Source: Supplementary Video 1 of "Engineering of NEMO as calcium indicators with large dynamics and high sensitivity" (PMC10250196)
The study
The authors build green calcium sensors, called NEMO, from the mNeonGreen-based sensor NCaMP7, and test them beside existing sensors in cultured cells, neurons, mouse brain and plants.

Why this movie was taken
It is part of the sensor screening in cultured human HEK293 cells. Left panel: cells expressing GCaMP6m, an existing sensor. Right panel: different cells expressing NEMOc, one of the new sensors. Both report calcium through their fluorescence intensity, shown in false colour on a bar from 0 to 30000 (black/blue low, through purple, red and yellow, to white high). A label at lower left names the stage: 'Rest' in the first frame, 'Ca' in the last. In the protocol, ionomycin (2.5 µM) and thapsigargin (1 µM) are used to empty the endoplasmic reticulum calcium store, and 100 mM calcium is added to the bath to drive maximal store-operated calcium entry. The methods give one image every 1 or 2 s for this type of imaging; the interval for this movie is not stated. No clock or scale bar is visible in the frames supplied.

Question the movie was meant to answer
How does the fluorescence of each sensor behave at rest and during these treatments, and how do the two panels compare?

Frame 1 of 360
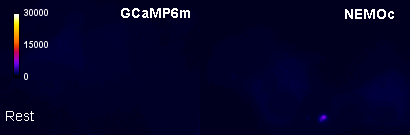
The HEK293 cells are at rest, holding cytosolic calcium low, so both sensors sit near the floor of the display scale. In cells like these, free cytosolic calcium is typically around 100 nM, against millimolar levels in normal medium and hundreds of micromolar in the endoplasmic reticulum (ER). Plasma-membrane pumps and the ER pump SERCA maintain these gradients.

Each sensor couples calmodulin and a calmodulin-binding peptide to a fluorescent protein, GFP-based in GCaMP6m and mNeonGreen-based in NEMOc. Calcium binding makes calmodulin clasp the peptide, shifting the chromophore toward its bright state. At rest most sensor molecules should be calcium-free and dim.

The experiment will break this balance. Ionomycin carries calcium across membranes while thapsigargin blocks SERCA, so the ER store empties and cannot refill. Known work shows that ER STIM proteins sense this loss and open Orai channels; added calcium can then flood in, pushing the sensors toward saturation.

Now, the brightest cells of the two groups sit at nearly the same level, roughly 850 to 900 on the scale, and the dimmer cells in each barely emerge from a background near 500. GCaMP6m cells look harder to make out mainly because their surroundings glow slightly more. Equal dimness does not prove equal resting calcium, since expression and basal brightness may differ. The single bright speck beside the NEMOc cells is probably aggregated sensor or cell debris, since the neighbouring cytoplasm stays dark.

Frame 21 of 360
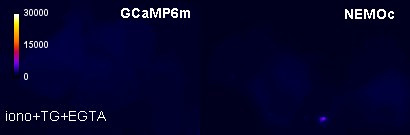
Calcium is probably just starting to leave internal stores in the GCaMP6m cells. Through the rest period both cell groups held a steady baseline. In the latest frame, with the label now naming ionomycin, thapsigargin and EGTA, the GCaMP6m cell bodies brighten slightly and together, so that their outlines emerge from background. The rise is still tiny on this scale.

EGTA chelates bath calcium, so entry from outside should be minimal and the likeliest source is the ER. Ionomycin makes the ER membrane leaky within seconds, while thapsigargin stops SERCA from recapturing what escapes.

The NEMOc cells show no clear rise yet. Their sensor may need more calcium to respond, or the drugs may have reached these separately imaged cells later; one early frame cannot decide. The bright speck stays bright without following the cells' signal, which fits aggregate or debris.

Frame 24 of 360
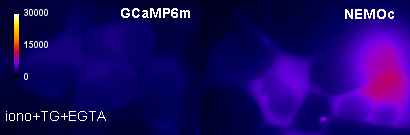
The ER stores now appear to be emptying into the cytosol in both cell groups. With EGTA limiting entry from outside, ionomycin leak with SERCA blocked remains the likeliest source. NEMOc cells, faint at the last note, brighten steeply: barely at first, then faster with each frame, until the brightest reaches roughly 10,000 on the scale. GCaMP6m cells rise together but only to a few thousand. The NEMOc lag was therefore brief.

This acceleration probably combines rising calcium with calmodulin's cooperative binding, which makes the sensor respond more than proportionally. Because NEMOc started almost as dim, its fold change looks larger, suggesting a wider dynamic range, although release may differ between these separate cells.

NEMOc cells brighten unequally, probably through expression or store content; the glow around the brightest is partly out-of-focus light. Rounded areas within the cell bodies stay dimmer than the surrounding cytoplasm. They are probably nuclei, with less sensor or delayed calcium, though overlapping, weakly expressing cells are possible.

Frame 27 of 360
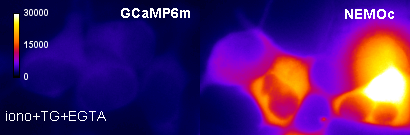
The NEMOc cells are still gaining cytosolic calcium, most likely because ionomycin drains the ER faster than the plasma-membrane pumps clear it. Their signal climbs in every frame by large, fairly even steps, no longer accelerating: the polygonal cell passes about 15,000, and the brightest exceeds the display maximum, so its true level is hidden.

The large rounded cell beside them, near the floor at the last note, now reaches several thousand. Its relative rise is steeper than its neighbour's, suggesting slightly later release rather than only weaker expression, although spilled light adds to its near edge.

The probable nuclei brighten along with the surrounding cytoplasm but stay dimmer, at about two thirds of its signal throughout the rise. This weakens the delayed-calcium idea and favours less sensor there, though out-of-focus cytoplasmic light contributes.

GCaMP6m cells still gain, by roughly 15 to 35 percent depending on the cell, but each step is smaller than the last, so they are levelling off at a few thousand. Their sensor may be near its ceiling, or their calcium may have stopped rising; the later calcium addition should help separate these.

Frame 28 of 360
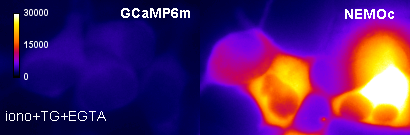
The large rounded NEMOc cell is still gaining cytosolic calcium, and in proportion it gains faster than its polygonal neighbour. Its cytoplasm climbs from roughly 9,000 to about 12,000, while the polygonal cell moves from the high teens to just above 20,000. The rounded cell brightens even along the edge farthest from that neighbour, so spilled light cannot explain most of its gain. This strengthens the idea that its store began emptying later.

The rise appears throughout its cytoplasm with no visible travelling front. That fits ionomycin leaking calcium from ER across the whole cell, although a fast wave could cross between frames. Its dimmer upper dome, probably the nucleus, brightens in step with the cytoplasm.

The polygonal cell's continuing climb shows that NEMOc is not yet at its ceiling there. GCaMP6m cells remain essentially flat, extending their plateau without revealing whether calcium or sensor limits it.

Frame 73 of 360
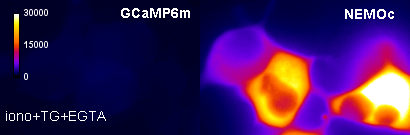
The ER stores are now probably running out, and the cells are clearing the calcium they released. The NEMOc cells kept rising just after the last note, held a broad peak, then declined. The polygonal cell went past the display maximum and is back in the low 20,000s; the rounded cell peaked in the high teens and has lost more than half of that. Nuclear areas fall along with cytoplasm.

With SERCA blocked, recovery probably depends on plasma-membrane pumps, while EGTA outside limits re-entry; mitochondrial uptake may also help. The main body of the brightest cell remains off scale, but its dimmer rounded areas, probably nuclei, have lost about 40 percent, so it is falling too. The dome-shaped glow above it shrinks much faster, losing about two thirds. That dome is therefore probably a separate out-of-focus cell clearing calcium on its own schedule, rather than light from the bright cell below.

GCaMP6m cells held a plateau, began fading earlier and are mostly close to resting level, although the central cell still keeps about a third of its rise. NEMOc's slower return could reflect tighter calcium binding, or larger or longer calcium signals in these separate cells. Slow unbinding is less likely: NEMOc's parent, NCaMP7, releases calcium with a half-time near 1 s (PMC7084697), although NEMOc itself may differ.

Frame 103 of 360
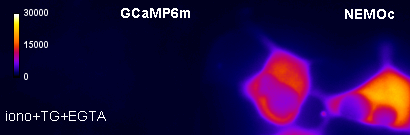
The NEMOc cells keep clearing calcium, each at its own pace. The rounded cell has finished: its cytoplasm sinks steadily almost to the display floor, leaving mainly glow along its neighbour's border. The polygonal cell loses nearly half of its signal, to about 13,000. The brightest cell comes back on scale, at about 20,000. The out-of-focus dome above it is almost gone well before that, leaving only the cell's own narrow upper process, which supports a separate cell that recovered earlier still.

Among the cells in focus, the rounded one brightened slightly later yet recovered first, so its calcium rise was probably briefer, through a smaller store or stronger plasma-membrane extrusion. All of them carry the same sensor, so binding kinetics alone cannot explain these differences. More sensor in the brighter cells could also buffer calcium and slow its removal. This cell-to-cell variation weakens any reading of NEMOc's slower return as purely a sensor property.

The rounded cell's near-complete recovery, with ionomycin still present, fits a drained ER and little entry under EGTA. GCaMP6m cells are back at the floor.

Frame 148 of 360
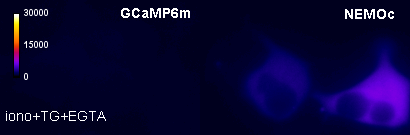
The remaining NEMOc cells are now clearing most of their released calcium, with plasma-membrane pumps probably doing most of the work while SERCA is blocked. The polygonal cell sinks from about 13,000 to perhaps 2,500, and the brightest from about 20,000 to between 6,000 and 7,000, so the order of recovery holds: rounded, polygonal, brightest.

Both cells lose signal by fairly similar steps, so each loss is a growing fraction of what remains. Simple exponential clearance, read by a linear sensor, would slow down instead. Calcium is probably leaving NEMOc's near-saturated range, where calmodulin's cooperative unbinding steepens the fall. The probable nuclei dim together with the cytoplasm and stay darker, still favouring less sensor there.

The bright speck, which had stood out by a nearly constant amount since rest, now loses about three quarters of that excess, mostly between frames 115 and 135. Inert debris should not do this, so it probably holds calcium-responsive sensor, perhaps in a cell fragment that was calcium-loaded from the start; a change of focus could add to the fall.

GCaMP6m cells remain at the floor. Low cytosolic calcium need not mean closed Orai channels: emptied stores should keep STIM active, but EGTA leaves little calcium to enter. Bleaching could contribute to the dimming; the later calcium addition should test that.

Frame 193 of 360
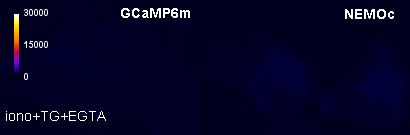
The last NEMOc cells finish clearing their released calcium and settle near their resting level, keeping the order of recovery: the polygonal cell arrives first, then the brightest. The brightest falls from about 7,000 to roughly 2,500 in the first third of the interval, then tails off and barely changes at the end. The steep fall noted earlier therefore ends in a flattening, probably as most NEMOc molecules become calcium-free; small further falls in calcium could go unseen near this floor.

Because cells under the same illumination dimmed at clearly different times, bleaching is unlikely to be the main cause. Cytoplasm and probable nuclei fade together, without a visible front.

GCaMP6m cells stay at the floor. A stable low signal in both groups, with ionomycin and thapsigargin still present, suggests drained stores and little entry under EGTA. Orai channels are probably open by now, awaiting external calcium, but nothing here shows that directly.

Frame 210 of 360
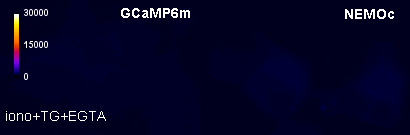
Both cell groups are holding cytosolic calcium low, with no clear change over this interval. The NEMOc cells stay just visible near the display floor, and any further dimming of the formerly brightest cell is no larger than the flicker between frames. GCaMP6m cells remain barely distinguishable from background.

No cell shows a second rise, which fits stores that have little left to release and cannot refill while SERCA is blocked and EGTA holds external calcium down. The plasma-membrane pumps probably now balance whatever small leak remains. This display cannot tell whether calcium sits at its original resting level or somewhat below it, because both sensors would be mostly calcium-free.

The quiet baseline is a useful starting point for the calcium addition. Even so, ionomycin could itself carry calcium inward if it is still present then, so a later rise would not by itself isolate entry through Orai.

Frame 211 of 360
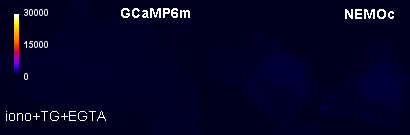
The cells are still holding cytosolic calcium low, and neither group shows a clear calcium change over this single frame step. The NEMOc cells look marginally more distinct, with their edges and the dim, probably nuclear areas slightly easier to see. This difference is no larger than earlier flicker, and a small focus shift could produce it without any calcium entering. GCaMP6m cells stay barely above background.

The label still names ionomycin, thapsigargin and EGTA, so there is no sign yet that calcium has been added. If entry were beginning through Orai channels or ionomycin, the signal should keep climbing over the next frames, as it did during store release. One faint step cannot show that, so the drained, low-calcium state still fits best.

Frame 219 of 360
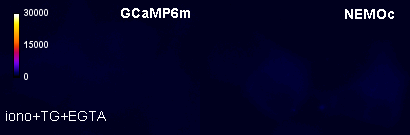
Both cell groups are still holding cytosolic calcium low, and no calcium entry has begun. The marginal gain in distinctness seen in the NEMOc cells at the last note did not build over the following frames; if anything, these cells end very slightly dimmer, within the range of their earlier flicker. Entry through Orai channels or ionomycin should have kept the signal climbing, so that faint step was most likely noise or a small focus shift. GCaMP6m cells remain barely above background.

The label still names EGTA, so the inward driving force for calcium is probably small even if STIM has already opened Orai. Plasma-membrane pumps probably keep up with any remaining leak. The continuing quiet also shows that the drugs alone produce no delayed second rise here, which gives the coming calcium addition a clean baseline.

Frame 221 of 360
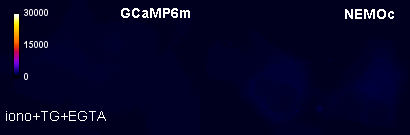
Both cell groups are still holding cytosolic calcium low, and no entry is visible: GCaMP6m cells stay barely above background, and NEMOc cells vary only within their earlier flicker.

What changes slightly is cell shape or position. At the last step, the lower edge of one NEMOc cell shifts outward, its dim, probably nuclear area becomes less sharply set off, and a small spot on its margin moves toward the bright speck beside it while that speck moves the opposite way. Opposite movements do not fit a simple sideways stage shift. The cells may have been nudged by fluid as solution was handled, or they may have relaxed during an unrecorded pause; a focus change could add to the effect.

The label still names EGTA, so this does not show that calcium has arrived. With little calcium outside, even open Orai channels would probably carry too little to raise the signal.

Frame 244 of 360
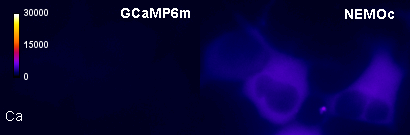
External calcium is now entering the NEMOc cells, ending the quiet state. They stay at baseline until the label changes to calcium at frame 241; then their cytoplasm climbs in four frames to roughly 4,000. The added calcium has probably overwhelmed the EGTA, restoring a steep inward gradient. Orai channels opened by store loss are the likely route, with residual ionomycin possibly contributing.

Cytoplasm looks evenly bright rather than brightest at the plasma membrane, so diffusion has probably already smoothed out the entering calcium. The rounded cell starts rising in the same frame but more slowly. The probable nuclei stand out darkly, at a steady fraction of the cytoplasm, which again favours less sensor there over delayed calcium.

The bright speck, almost dark before, jumps close to its resting-period brightness in a single frame, while the cells have barely begun to rise. This strongly supports calcium-responsive sensor in a leaky cell fragment, filled by bath calcium at once and lacking the pumps that hold intact cells back. A small focus shift may add to the jump.

NEMOc's recovery weakens bleaching as the cause of its earlier dimming. GCaMP6m cells show no rise yet; later calcium arrival or a smaller sensor response could explain this.

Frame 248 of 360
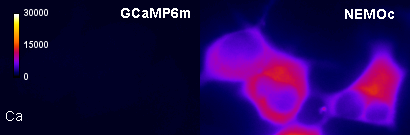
Calcium is flooding into the NEMOc cells faster than their plasma-membrane pumps can remove it. The polygonal cell climbs in every frame, from about 4,000 to roughly 11,000, and the cells farther away rise with it. That fits a shared stimulus reaching the whole field, with entry through Orai channels and perhaps ionomycin.

The slower cell, the rounded one, now catches up. It rises from around 2,200 to above 8,000, a larger fold change with growing steps, so it was held back rather than unresponsive. It also recovered before its in-focus neighbours after store release. Stronger extrusion would explain both, holding its calcium below NEMOc's steep range for longer.

The probable nuclei brighten with the cytoplasm but stay darker, again favouring less sensor there. The speck adds little beyond the rising light around it. Having jumped almost fully in its first frame, it behaves like sensor already near its ceiling, as expected for a fragment open to the bath.

GCaMP6m cells remain at the floor. Their sensor responded promptly to store release, so later or weaker calcium entry into these separate cells seems more likely than slow sensing.

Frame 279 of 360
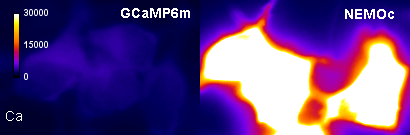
Calcium entry now lifts both sensors, and the GCaMP6m cells finally join. They stay at the floor until about frame 255, brighten together, then level off at roughly 2,000 to 4,000, depending on the cell. Their prompt, shared start supports later calcium arrival in that separate recording over slow sensing.

The NEMOc cells climb past the display maximum. The rounded cell, which peaked in the high teens during store release, also exceeds 30,000, so release had not saturated its sensor; this weakens my near-saturation reading of the earlier decline. Each GCaMP6m cell, by contrast, returns to within about a tenth of its own release plateau, which favours a sensor ceiling if entry raised calcium further in those cells too.

The out-of-focus dome seen over the brightest cell during release does not light up again. When that cell passes the same level, the space above it stays far dimmer than before, so the overlying cell has probably moved or detached, or no longer responds. Later the brightest cell's own upper end broadens into that space.

The probable nuclei brighten behind the cytoplasm and mostly reach the maximum as well, so their lost contrast is clipping, not equalised sensor. Dim cells in between also brighten, partly from spilled light. NEMOc's true plateau is hidden, but its response clearly spans far more intensity.

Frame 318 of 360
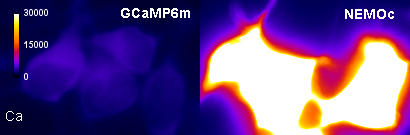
Calcium stays high in both cell groups, with entry probably still matching or exceeding extrusion and no recovery like the one after store release. That fits continued inflow down the steep gradient through Orai channels, perhaps with ionomycin, while SERCA cannot refill the ER. In the NEMOc group, the last sub-maximal patch, probably nuclear, passes the display maximum. The small dim area between the large cells rises from about 15,000 to nearly 19,000, and the recess beside it also brightens. These may be weakly expressing cells or gaps collecting neighbours' light; either way, signal was still being gained somewhere behind the clipping. A small dip in the last three frames affects cells and empty background alike, so it is illumination, not calcium.

GCaMP6m cells end about an eighth brighter, but this comes as one abrupt step shared by every cell and the background, so it is probably illumination too. Their plateau is otherwise steady, still consistent with a sensor ceiling.

The NEMOc cells also reshape: the brightest cell's upper end broadens until about frame 290 and then starts to draw back, while the outer margin of the rounded cell draws inward. Sustained calcium may be driving actomyosin contraction or swelling, though focus drift could contribute.

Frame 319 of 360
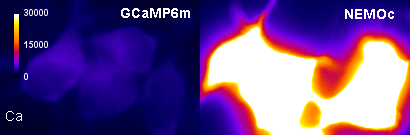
Calcium remains high in both cell groups, with inflow still apparently matching or exceeding extrusion, and this single step brings no biological change. The NEMOc group brightens by about a tenth, but by the same proportion in the recess, the small enclosed dim area, the outer margins and the empty background. Only a change in illumination would do that; the closing-in of the clipped borders around the dim area follows from it and shows neither calcium gain nor cell movement.

GCaMP6m cells show no change, staying at a few thousand, so their plateau continues and still fits a sensor ceiling.

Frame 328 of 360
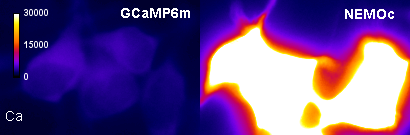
The cells still hold cytosolic calcium high, with inflow apparently matching or exceeding extrusion, and no recovery begins in either group. Among the NEMOc cells, the recess between the large bodies and the small enclosed dim area both brighten by about 7 percent, to roughly 14,000 and 21,000. They may be weakly expressing cells still gaining calcium, or spaces collecting more of their neighbours' glow.

The outer end of the rounded cell and the upper end of the brightest cell lose signal at their edges over the same frames, while signal outside the group's lower margins spreads slightly. Illumination is steady here, and it could not move different edges in opposite directions, so the cells are probably reshaping a little. Slow rounding or contraction under sustained calcium could explain this, though slight defocus could contribute. Clipping hides whether calcium or NEMOc fluorescence is still rising inside the cells.

GCaMP6m cells stay flat at a few thousand. Neither group shows bleaching large enough to lower its signal visibly over this interval, although clipping could mask it in NEMOc.

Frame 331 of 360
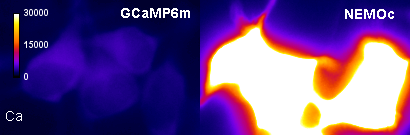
Both cell groups still hold cytosolic calcium high, with inflow apparently matching or exceeding extrusion, and there is no lasting change over this interval. The NEMOc signal dips for two frames and then returns: the recess between the large bodies falls by about 8 percent and recovers, while the small enclosed dim area widens and narrows again. The clipped borders of several cells retreat slightly at the same moments. Such a brief dip, shared in equal proportion by cells, the glow between them and the background, is an illumination fluctuation rather than calcium falling and recovering in every cell at once.

It resembles the single-step brightening just before, which had no biological meaning either. The gradual edge changes of the last note differ, because they developed over several frames and in opposite directions at different edges, so they still suggest slow reshaping.

GCaMP6m cells stay at a few thousand, continuing their plateau.

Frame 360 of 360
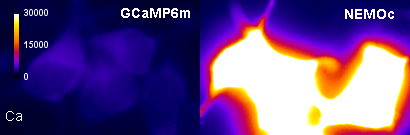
Both cell groups keep cytosolic calcium high to the end, with inflow still apparently balancing or exceeding extrusion, while the NEMOc cells slowly pull in some of their edges. The rounded cell's outer end and the brightest cell's upper end retreat steadily, yet the recess between the large bodies brightens from about 14,000 to 17,000 and the enclosed dim area shrinks. Uniform dimming or brightening would not move these in opposite directions, so this sustained trend strengthens the case for rounding or contraction. Calcium-driven actomyosin tension or calcium overload is a plausible cause, though focus drift could contribute. A rounded body in the recess also becomes more distinct, perhaps a bleb or a weakly expressing cell.

GCaMP6m cells hold their plateau until four frames from the end, when every cell and the background drop by about a tenth in one step. That is probably illumination, so it shows neither bleaching nor a calcium decline. NEMOc starts about as dim but exceeds 30,000, suggesting a much wider response range, although expression and calcium load may differ and clipping hides its maximum.

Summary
HEK293 cells keep cytosolic calcium low by pumping it out of the cell and into the ER. The interval is unstated, so times are frame numbers. At rest (frame 1), both sensors were about equally dim. After ionomycin, thapsigargin and EGTA, GCaMP6m cells began brightening at frame 21 and NEMOc cells at about frame 22, most likely as the ER leaked calcium that SERCA could not recapture. GCaMP6m levelled off at a few thousand and was mostly near baseline by frame 73. NEMOc cells peaked between frames 28 and 73, some beyond 30,000, then recovered one by one by about frame 193, probably through plasma-membrane extrusion. Both groups stayed quiet until calcium was added. NEMOc cells rose from frame 241 and GCaMP6m cells, in a separate recording, from about frame 255. From known biology, STIM-opened Orai channels are the likely route, with ionomycin possibly contributing. Signals stayed high through frame 360, so inflow at least matched extrusion, while NEMOc cells slowly changed shape. Small abrupt steps shared by a whole panel, including background, are illumination changes.

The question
The movie answers this partly. Both sensors are dim at rest (frame 1), brighten during store release (frames 21–73), return to baseline (frames 193–221) and brighten again after calcium addition (frames 241–360). They start at similar levels, yet NEMOc exceeds 30,000 in both responses, while GCaMP6m reaches only about 2,000 to 4,500. Above background, this is roughly 10- to 15-fold for GCaMP6m and at least 60-fold for NEMOc, in line with other reports of dynamic ranges above 100 for NEMO sensors (PMC10551778). Each GCaMP6m cell also returns to nearly its own release plateau when calcium is added, while the rounded NEMOc cell goes from about 18,500 to beyond 30,000, which suggests a sensor ceiling for GCaMP6m. The exact advantage stays open: NEMOc clips, both baselines lie near the display floor, and the cells are different, with unknown expression and calcium load. Kinetics and affinity cannot be compared, because calcium itself was not measured independently.

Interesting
First, NEMOc cells recover from store release at different times (frames 73–193). A probable out-of-focus cell over the brightest one recovers earliest; among cells in focus, the rounded one brightens slightly late, recovers first and rises more slowly at the start of entry (frames 241–248). Stronger extrusion would explain the rounded cell; less sensor buffering is an alternative. Moderately sure of the pattern, unsure of the cause. Test: co-image a red calcium dye and an expression marker, then inhibit PMCA.

Second, probable nuclei stay dimmer than cytoplasm while rising and falling with it (frames 24–148), at a nearly constant fraction during the first rise. This suggests less nuclear sensor rather than delayed calcium. Fairly sure, though out-of-focus light contributes. Test: confocal imaging with a nuclear stain and a calcium-insensitive tag on the sensor.

Third, the bright speck beside the NEMOc cells is not inert: it dims under EGTA (mostly frames 115–135) and returns in a single frame at calcium addition (frame 241), ahead of the cells. A leaky cell fragment holding sensor would do this. Fairly sure that it responds to calcium, unsure what it is. Test: a membrane marker and a dead-cell dye.

Fourth, under sustained calcium some outer margins of the NEMOc cells retreat while a rounded body emerges between them (frames 279–360). This could be actomyosin contraction, blebbing or early calcium toxicity. Low confidence, because clipping and focus drift interfere. Test: a membrane marker with z-stacks, with and without blebbistatin, and a matched 100 mM osmotic control.

